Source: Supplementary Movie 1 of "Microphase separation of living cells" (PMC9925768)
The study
The authors grow the amoeba Dictyostelium discoideum on an impermeable dish bottom under a millimetre-scale film of still nutrient medium. They film the population for days and ask what governs how the cells are arranged in space, testing cell-cell adhesion and oxygen supply with experiments, an analytical model and simulations.

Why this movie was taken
It is the basic description of the untreated system. AX2 axenic cells were plated at 7.5 × 10^4 cells/cm2 in HL5 growth medium with glucose at 22 °C. The movie starts 24 h after plating, when the density is about 4.5 × 10^5 cells/cm2. It is a single brightfield (transmitted light) field, probably taken with a 4X objective on an inverted microscope. There is no fluorescent marker; grey level reflects the light transmitted through the cells. The medium height is probably 1.5 mm, as in the matching figure, but is not confirmed for this movie. The printed clock is h:min after plating, from 24:00 to about 53:30, with roughly 10 min between frames (estimated from the clock and frame count). Scale bar 500 µm.

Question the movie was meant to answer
How do the number and spatial distribution of the cells in the field change over time after plating, if at all?

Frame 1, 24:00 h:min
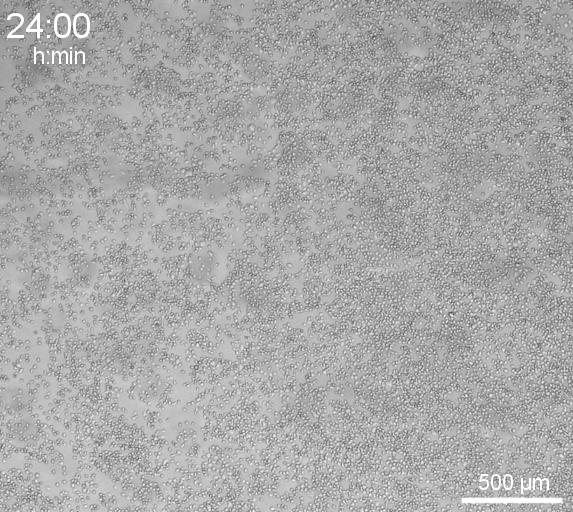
These are vegetative Dictyostelium amoebae, single cells about 10 µm across that crawl on the dish by actin-driven pseudopods, take up HL5 mainly by macropinocytosis and divide by fission. The rise from 7.5 × 10^4 to about 4.5 × 10^5 cells/cm2 in 24 h is roughly 2.6 doublings, or one every 9 h or so, as expected for well-fed AX2. The cells respire at the bottom of a still film, so their oxygen must diffuse down from the air; as they multiply, demand could outrun supply. They can also stick to one another on contact. The experiment asks how growth, motility, adhesion and oxygen together set where cells sit. Because food is plentiful, the cAMP-driven aggregation known from starved cells is not expected at this stage.

At 24 h the population is still a mostly single-layered, dispersed lawn: individual cells remain resolvable, and I see no compact, multilayered mounds. The lawn is uneven, nearly continuous on one side and sparser on the other, with loose patches separated by bare gaps of about 100 µm. That patchiness probably reflects uneven seeding, daughters staying near each other and perhaps weak adhesion; one frame cannot separate these. The broad dim smudges are probably out of focus, so I do not read them as aggregates.

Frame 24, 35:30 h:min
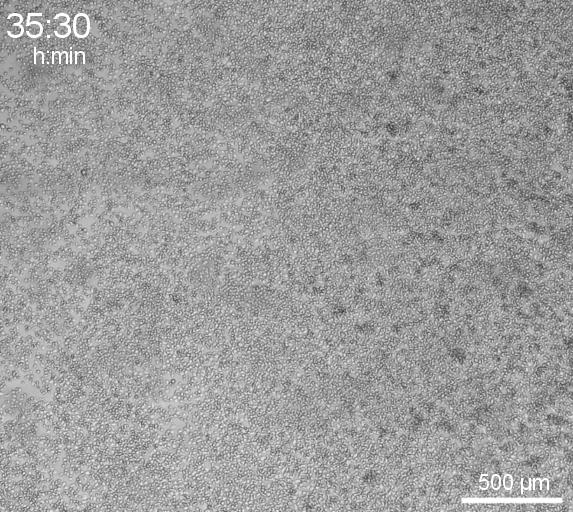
The amoebae have shifted from filling the dish bottom to clumping on one another, and their first clumps are reversible. For the first 7 h or so, division probably does most of the work: bare floor on the sparser side falls from about 15% to 3% and the denser side becomes a nearly continuous sheet, with crawling spreading the daughters. The movie's legend puts density near 7.5 × 10^5 cells/cm2 at 35 h, less than the 10^6 or so a 9 h doubling would give, so growth has probably slowed.

At 33:30 small clumps appear in one part of the densest region, and by 34:00 they fill it, many 30–60 µm wide. They loosen within half an hour, and at 35:30 only scattered clumps remain across the denser half, while the sparser side stays a dispersed lawn. Onset where cells are most crowded fits a density threshold. In other work these cells each use about 1.2 × 10^-16 mol of oxygen per second, and move faster and toward oxygen near 1% (PMC8378850). By my estimate, a still 1.5 mm film could supply only about 3 × 10^5 such cells/cm2, so low oxygen is a plausible trigger, though not measured here; overcrowding or adhesion alone could also explain it. I see no converging streams, so nothing here points to starvation-type aggregation.

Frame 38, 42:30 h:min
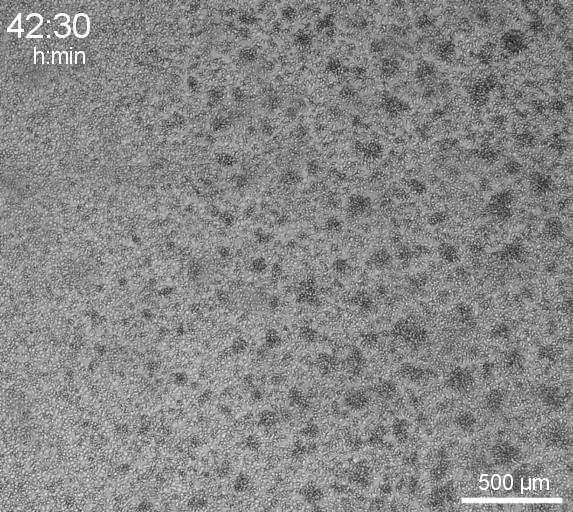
The amoebae are clumping in repeated, reversible pulses, so these aggregates are loose assemblies that cells can enter and leave. By 36:30, within an hour of the previous lull, cells across the denser half have gathered again into about a hundred clumps and left thinned, partly bare floor between them, behind a fairly sharp boundary with the still-dispersed lawn. Cells crawling several µm per minute could cover such short distances in that time. Vacating floor argues against overcrowding alone and favours cells sticking together.

By 38:00 fewer, compact clumps remain, and by 39:00 most have loosened as cells refill the gaps. Clumps return at 39:30, ease slightly at 40:00, then build from 40:30 and spread into the formerly sparse side, which has meanwhile filled in. At 42:30 the larger clumps reach about 100–150 µm and sit within a continuous carpet.

The sharp boundary and its later spread fit a threshold, possibly low oxygen altering adhesion or motility. The repeated loosening suggests that the population hovers near this threshold; brief oxygen recoveries are one guess. Still no streams form.

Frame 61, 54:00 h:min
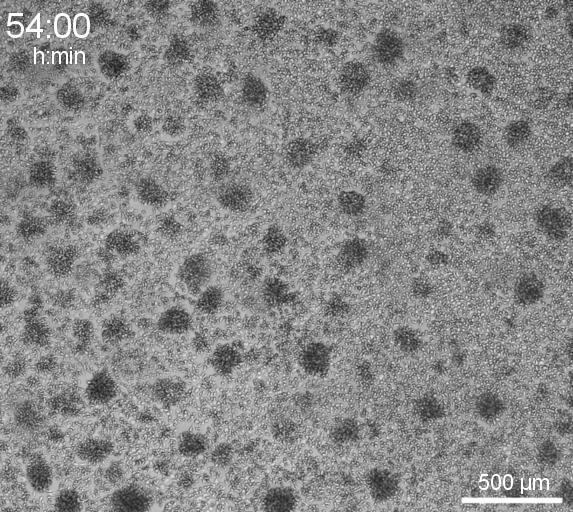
The amoebae now live in two coexisting states across the whole field: compact, rounded aggregates and a thin layer of single cells between them. Aggregation reaches the last dispersed region between about 46:30 and 50:00, consistent with its lower-density cells crossing the same threshold later. On the side that clumped first, many small aggregates have given way to fewer, larger ones. Fusion, or small clumps losing cells to larger ones, could do this; the time steps are too coarse to tell.

After about 48:00 the largest aggregates change little, staying around 150–190 µm. This hints at a limit on coarsening, probably because cells keep leaving as well as joining. Adhesion would hold cells together, while poor oxygen supply inside a mound might push some out, but oxygen is not measured here. In the newly aggregating region, bare floor opens around mounds by 52:00, showing that cells are recruited locally. Still no streams, so this resembles adhesive separation more than cAMP-relayed development.

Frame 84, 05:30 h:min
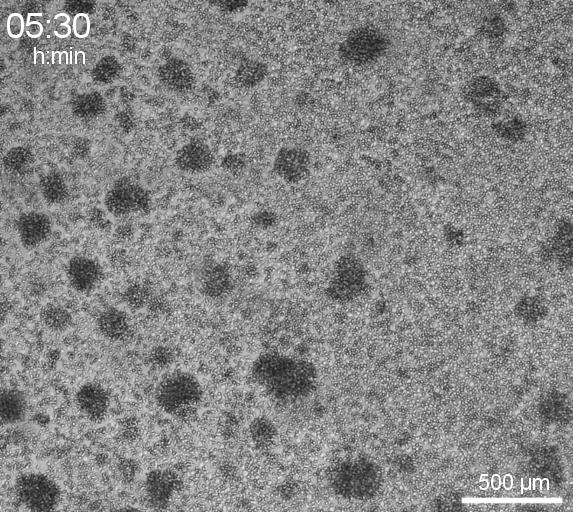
The aggregates keep coarsening while exchanging with a persistent carpet of single cells. Reading the clock's restart as 60:00, this is about 65:30 after plating. The number of distinct mounds falls by roughly a third, and the largest now span about 220–250 µm, with one two-lobed mass about 300 µm wide. That weakens my earlier suggestion that they had reached a size limit.

The loss is gradual, and the aggregates shift and change outline throughout, so they are mobile. The two-lobed mass records a fusion: a dark mound travels several hundred µm from 02:30, lies beside a smaller, paler one at 05:00, and shares one outline with it at 05:30, which adhesive cells would favour. Pale, loose aggregates beside compact ones suggest that some lose cells to the carpet, though thickness or focus could contribute.

The side that clumped first is now mostly a near-continuous carpet with few mounds, whereas the late-clumping side holds most of them. Early aggregation therefore did not consume the single cells or fix where mounds stay. Cells detaching, perhaps from oxygen-poor mound interiors, and continued division could both replenish the carpet. No streams or tips appear, so this still does not resemble starvation development.

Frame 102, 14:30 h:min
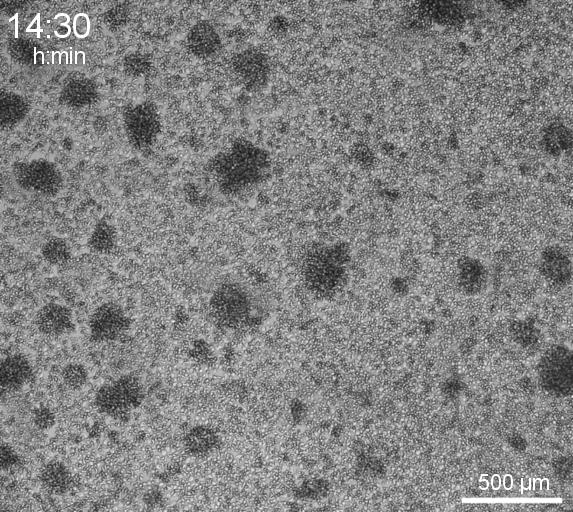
The aggregates are turning over as whole bodies while their population changes little: roughly as many remain as nine hours earlier, and the largest still span about 300 µm. Coarsening is now nearly balanced by renewal.

Fusion proceeds stepwise, and a first contact need not last. Two neighbours touch at 12:00, part by 12:30 and fuse by 13:00; a third mound, then about 325 µm away, joins by 14:00, giving one irregular mass by 14:30, as expected if adhesive cells join on contact. The earlier two-lobed mass rounds up, then from 07:30 travels about half a millimetre and leaves the field after 10:30, at roughly 3 µm/min, while another large mound hardly moves, so drift of the whole culture cannot explain this. Unequal crawling or cell exchange around each mound's edge probably moves it.

Renewal comes from the carpet: small clumps appear where large mounds left, and on the carpet-rich side, which had clumped first, one loose cluster compacts and grows after 11:30. Cell loss from mounds, perhaps limited by oxygen, could oppose unlimited growth, but I cannot see individual cells leaving.

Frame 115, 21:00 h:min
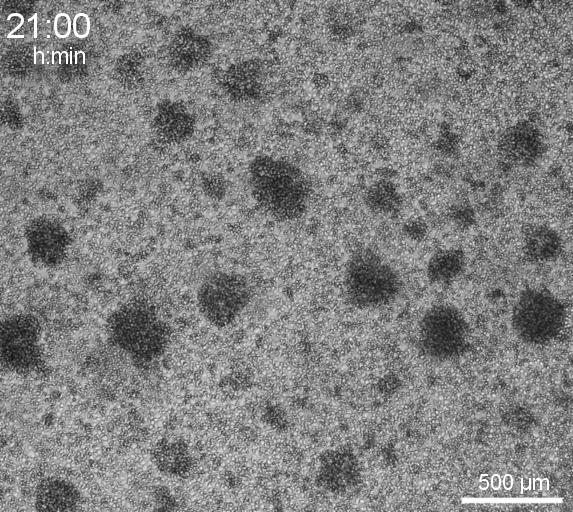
Fusion now dominates on the late-clumping side, where most mounds are, while new mounds assemble from the carpet on the side that clumped first. Two mounds touch at 15:30 and share one rounded outline by 16:00–16:30. At 18:00 a two-lobed mass lies beside another mound; by 19:00 they form one elongated body about 400 µm long, which rounds up to roughly 300 µm by 19:30–20:00. That rapid rounding resembles liquid-like tissue, probably because adhesive, motile cells rearrange to maximise contacts.

Fusion thins the mounds on this side. On the carpet-rich side, faint clusters become compact mounds and large ones travel in, so the aggregates are more evenly spread across the field and the number wider than 200 µm about doubles. Coarsening has therefore resumed. One incoming mound covers about 200 µm in an hour, close to single-amoeba speed, then slows sharply, so its motion is not steady.

Another mound loosens, then becomes more compact without fusing, which suggests continuing exchange with the carpet. Oxygen could bias movement and cell loss, but this movie does not test it. Still no streams or tips form.

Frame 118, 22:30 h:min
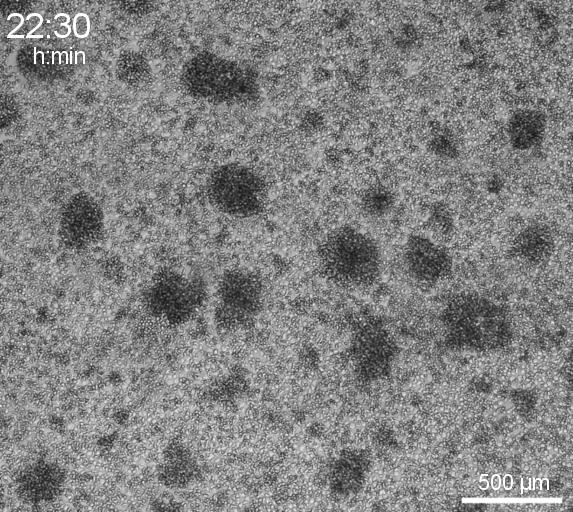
The aggregates are still fusing, moving independently and exchanging cells with the carpet. Three neighbours merge stepwise: two become one elongated mass by 22:00, and the third joins by 22:30 to make a body about 375 µm long that has not yet rounded. Another elongated mound rounds up within half an hour, again resembling an adhesive, liquid-like tissue.

Several large mounds travel about 200–350 µm in 90 min (2–4 µm/min), some in opposite directions, while one between them barely moves. Currents carrying the whole culture therefore cannot explain it. Two mounds close from about 450 to 310 µm without touching; attraction, perhaps through shared oxygen gradients, or chance would look the same.

Fusion is not the only fate. One compact, moving mound becomes broad and pale by 22:30, with darker carpet around and behind it, probably because it sheds cells as it spreads, while a smaller neighbour enlarges to about 230 µm without a visible merger. Such loosening could help keep fusion from ending in a single mass.

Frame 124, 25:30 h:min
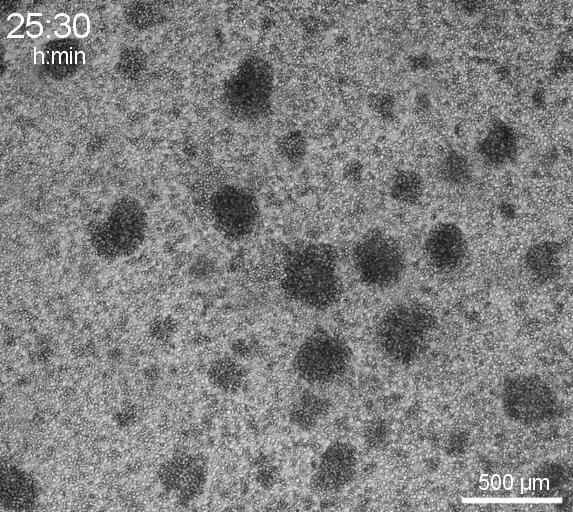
Fusion and mound movement continue, and loosened mounds can pull back together. Two mounds that had been closing meet by 23:30 as one body over 400 µm long, round up to roughly 300–350 µm by 24:00, then travel on about 320 µm in the next 90 min. The three-mound body from 22:30 has also rounded. Such quick rounding again suggests adhesive cells rearranging to increase their contacts.

The broad, pale mound I thought was shedding cells becomes compact again by 23:00–24:00, so that was at least partly a reversible flattening or loosening; it broadens once more by 24:30–25:00. It moves about 2 µm/min while remaining separate from its neighbour.

Several mounds move toward the same region from opposite sides, which could reflect attraction or chance. They sit about 350–450 µm apart, yet one pair has closed to a gap of about 60 µm without touching. Proximity alone therefore need not mean immediate fusion. Loose clusters in the carpet suggest continued local assembly, with no streams.

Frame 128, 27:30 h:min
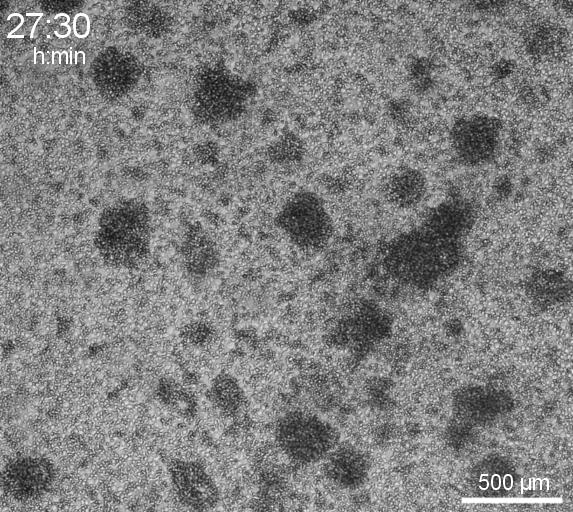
The aggregates keep fusing, but not every approach ends in a merger. The pair left 60 µm apart makes contact by 26:00 and rounds up by 27:00 to about 330 µm. The new mound covers less floor than its two parents combined and looks darker at 26:30, so its cells probably stack higher, although some may have been shed into the denser carpet behind it. It moves about 3 µm/min and by 27:30 joins a third mound in an elongated body over 500 µm long, not yet rounded.

Compact mounds also absorb loose clusters: one near the field's edge takes in a pale neighbour by 26:30. Two other large mounds, about 430 µm apart at 25:30, instead separate to about 600 µm; one turns irregular and looser, while the other nearly touches a smaller mound. This divergence weakens the idea of general attraction and favours unsteady, independent motility with adhesion on contact. New loose clusters in the carpet continue to supply small aggregates.

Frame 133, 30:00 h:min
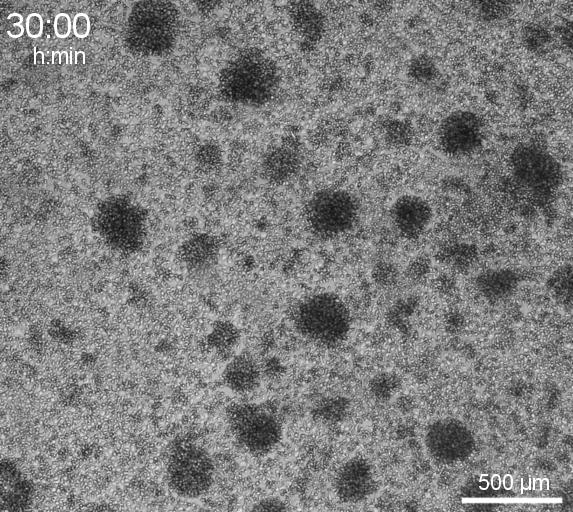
The aggregates are shedding cells as well as fusing, and neighbours probably collect what is lost. The fused body from 27:30 does not simply round up: by 28:00 it has a compact front and leaves a pale tail behind it. It moves off at about 4 µm/min while the tail breaks into loose patches. By 30:00 it covers less floor, about 250 by 350 µm, and small clusters occupy its path. This tail disperses rather than feeding inward, so it is not an aggregation stream. Quick rounding therefore need not conserve cells, as I had implied.

A small mound beside the trail joins a loose strand by 29:00 and compacts by 30:00 into a dark mound about 190 µm wide, probably incorporating shed cells. Elsewhere two mounds fuse and round up within about an hour, but the pair that nearly touched at 27:30 separates to about 550 µm. Weaker adhesion at the rear, or oxygen-guided movement at the front, could cause shedding; neither is measured here.

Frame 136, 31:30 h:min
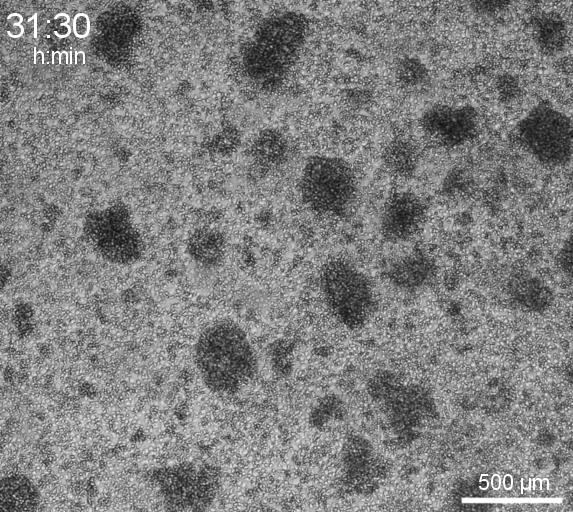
The aggregates keep recycling cells: patches probably shed by the moving mound regather into a new one. Several loose clusters along its former path merge by 31:00 into a pale patch about 350 µm wide, then tighten by 31:30 to about 200–250 µm. My 30:00 note implied that neighbours collect what is lost; shed cells can apparently also reassemble on their own, probably because they remain adhesive. The presumed parent mound broadens and pales by 31:00, then is compact again half an hour later, another reversible loosening.

Fusion continues. In the lower half, small mounds join a larger one arriving at about 5 µm/min; the elongated body at 31:00 is rounded by 31:30, about 285 by 340 µm. Another pair forms a body over 400 µm long that is not yet rounded. A third mound loosens as it travels and engulfs a stationary small cluster, staying irregular. Fluctuating cohesion, perhaps oxygen-dependent, could explain these differing outcomes.

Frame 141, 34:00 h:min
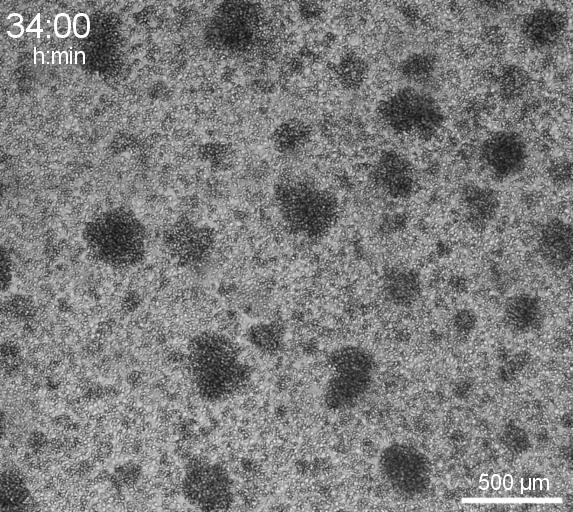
The aggregates repeatedly loosen and tighten while fusing, so cohesion fluctuates within each body. By 32:00 several irregular mounds across the field have become smaller in outline and darker, including the one I called persistently irregular at 31:30, and the 400 µm body has rounded. The differing outcomes I noted then were therefore largely a matter of timing. A shared cue such as oxygen could explain tightening together, although better focus may exaggerate it.

Fusion still varies in pace. Near the lower edge, two mounds form a pale body about 400 µm long at 33:30, which rounds to about 250 µm by 34:00. Another pair, joined at 33:00, stays two-lobed an hour later. Two large mounds travel about 3–4 µm/min past a small one, one leaving a gap of only about 60 µm, yet it remains separate, so fusion probably needs contact. Two others barely move. Small clusters tightening in the carpet keep replacing merged mounds, still without streams.

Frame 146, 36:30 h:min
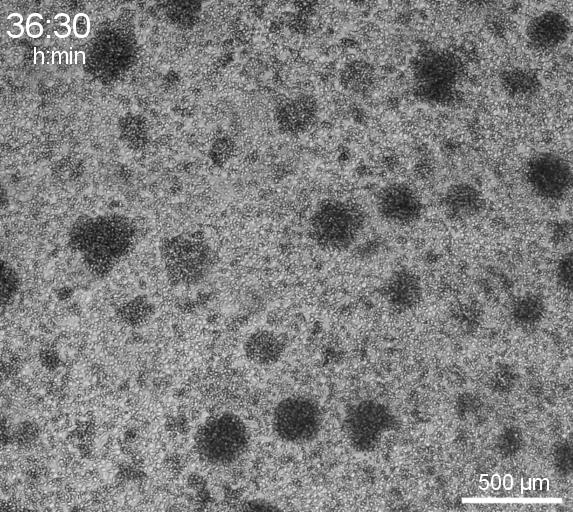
The aggregates crowd together without necessarily fusing. In the lower half, the two-lobed mound rounds up, then it and two neighbours converge at about 2 µm/min, one from the opposite direction. Two of them are separated by only a narrow strip of carpet at 36:00, yet by 36:30 all three stand in a row with gaps of roughly 120 µm. Another pair closes to about 70 µm and also stays separate. Adhesion probably acts only once edge cells touch; slowing or steering by overlapping oxygen-poor zones is a guess.

Where contact does occur, fusion remains quick: a large mound and a small neighbour form an elongated body by 35:30 that is compact by 36:00.

One mound stays broad and pale throughout, probably because it has fewer stacked cells, while nearby mounds remain dark. Cohesion therefore also varies locally, which limits the shared-cue explanation from 34:00. Small clusters still tighten within the carpet.

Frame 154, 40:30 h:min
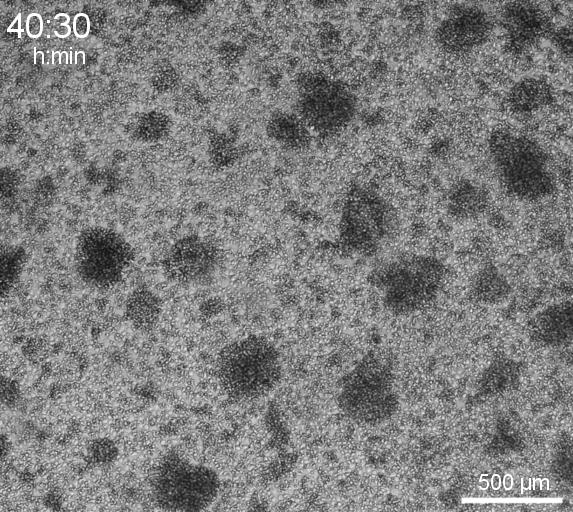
The aggregates are exchanging fusion partners as they wander, so crowding alone does not bind neighbours. The row of three separates from 37:00: by 38:30 its members, once about 370 µm apart centre to centre, sit roughly 550–640 µm apart. The middle one instead reaches a small pale mound; the two are bridged at 38:30 and form one rounded body by 39:00, about 300 µm wide at 40:30. Another row breaks up similarly, one member fusing with a paler mound beside it. This weakens my 36:30 guess that shared oxygen-poor zones slow or steer mounds together; independent motility with contact adhesion suffices.

Several mounds broaden and pale around 38:00–38:30; many then tighten together by 39:30 and loosen again by 40:00, while one barely moving mound stays dark. Cohesion thus changes partly in step across the field and partly mound by mound. Loose clusters thicken into a strand by 40:30 on ground the middle mound had left, either from shed cells or from the carpet. One large mound travels about 600 µm and another about 300 µm toward the field's edge, and overall mound turnover continues without streams.

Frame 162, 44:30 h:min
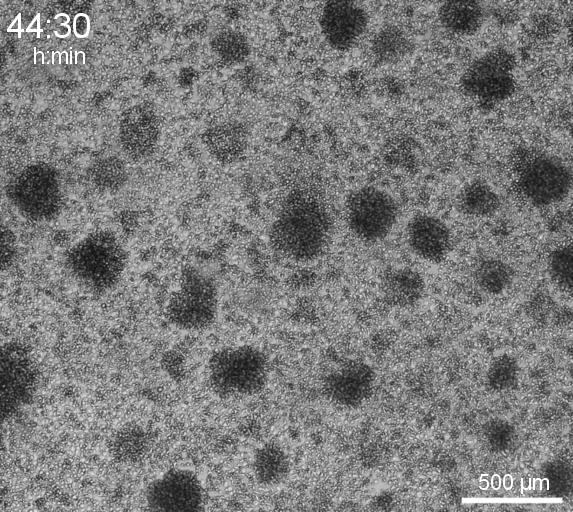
The aggregates loosen and tighten repeatedly, and much of this happens together across the field. One lower-half mound is compact at 41:00, broad and pale at 42:30 and compact again by 44:00; two others follow by 44:00 after being pale at 42:30–43:00. This again points to a shared cue such as oxygen acting on top of local variation, although a few pale clusters never darken.

Small bodies still assemble. The loose strand on vacated ground condenses into a mound about 170 µm wide, and a pale mound probably joins two small clusters in a triangular mass at 42:30 that is round by 44:00. A large mound and its neighbour fuse by 41:00; the product travels about 450 µm after 42:00, reaching roughly 5 µm/min, and ends with a diffuse rear, possibly shedding cells. It comes within about 50 µm of a nearly stationary mound, then the gap widens without fusion, again suggesting that adhesion needs contact.

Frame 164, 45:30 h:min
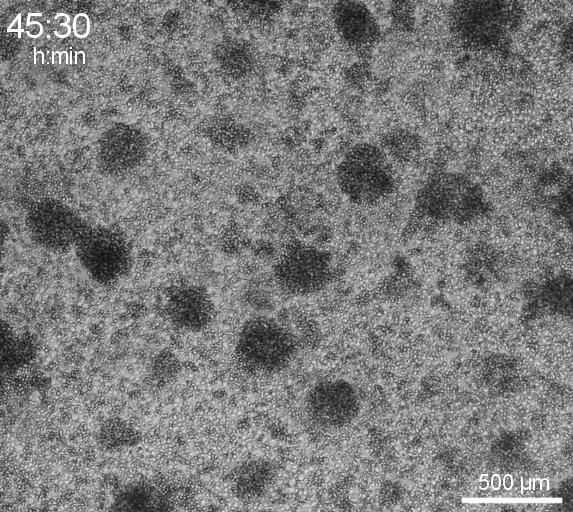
The aggregates fuse in several places while small neighbours loosen, so cells are being concentrated into fewer, larger bodies. Near the upper edge, two mounds touch by 45:00 and share one broad outline, about 360 µm wide, by 45:30. A second pair joins on the side that clumped first, leaving a pale tail. On the opposite side, one mound travels at about 3 µm/min into a nearly stationary one, and the necked body, about 600 µm long, has not yet rounded.

A pale mound and its faint neighbour also tighten into one body about 250 µm wide, while several small mounds on the side that clumped first become paler and more diffuse. Such opposite changes at the same time weaken the field-wide cue I favoured at 44:30. Small mounds probably lose cells more readily because more of their cells sit at the edge.

The central mound moves at about 3–4 µm/min and shrinks in outline, with loose patches behind it that suggest shedding.

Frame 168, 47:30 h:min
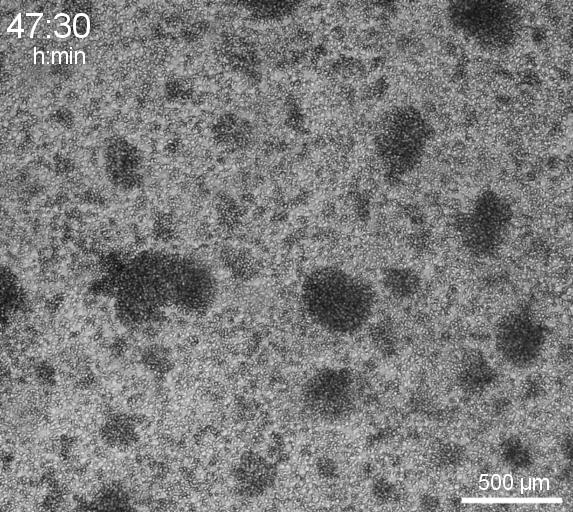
The aggregates keep fusing in sequence, making the bodies in the lower half fewer and larger. The necked body rounds up by 46:00 to about 400 by 290 µm, then advances at roughly 2–3 µm/min into a nearly stationary neighbour. By 47:30 they form a notched mass about 600 µm long, with a ragged rear that suggests shedding. Two central mounds cross a gap of about 150 µm and join by 46:00; their product has lost its protruding arms by 47:00 and is about 350 µm wide. As before, adhesion probably drives this rounding once motile edge cells touch.

On the side that clumped first, one mound is compact at 46:30, pale and stretched at 47:00, then darker again at 47:30, while the central body stays dark, so loosening is local here. Small mounds that had paled by 45:30 have tightened again, which weakens my suggestion that their size made them lose cells; reversible loosening fits better. The carpet persists between them, still without streams.

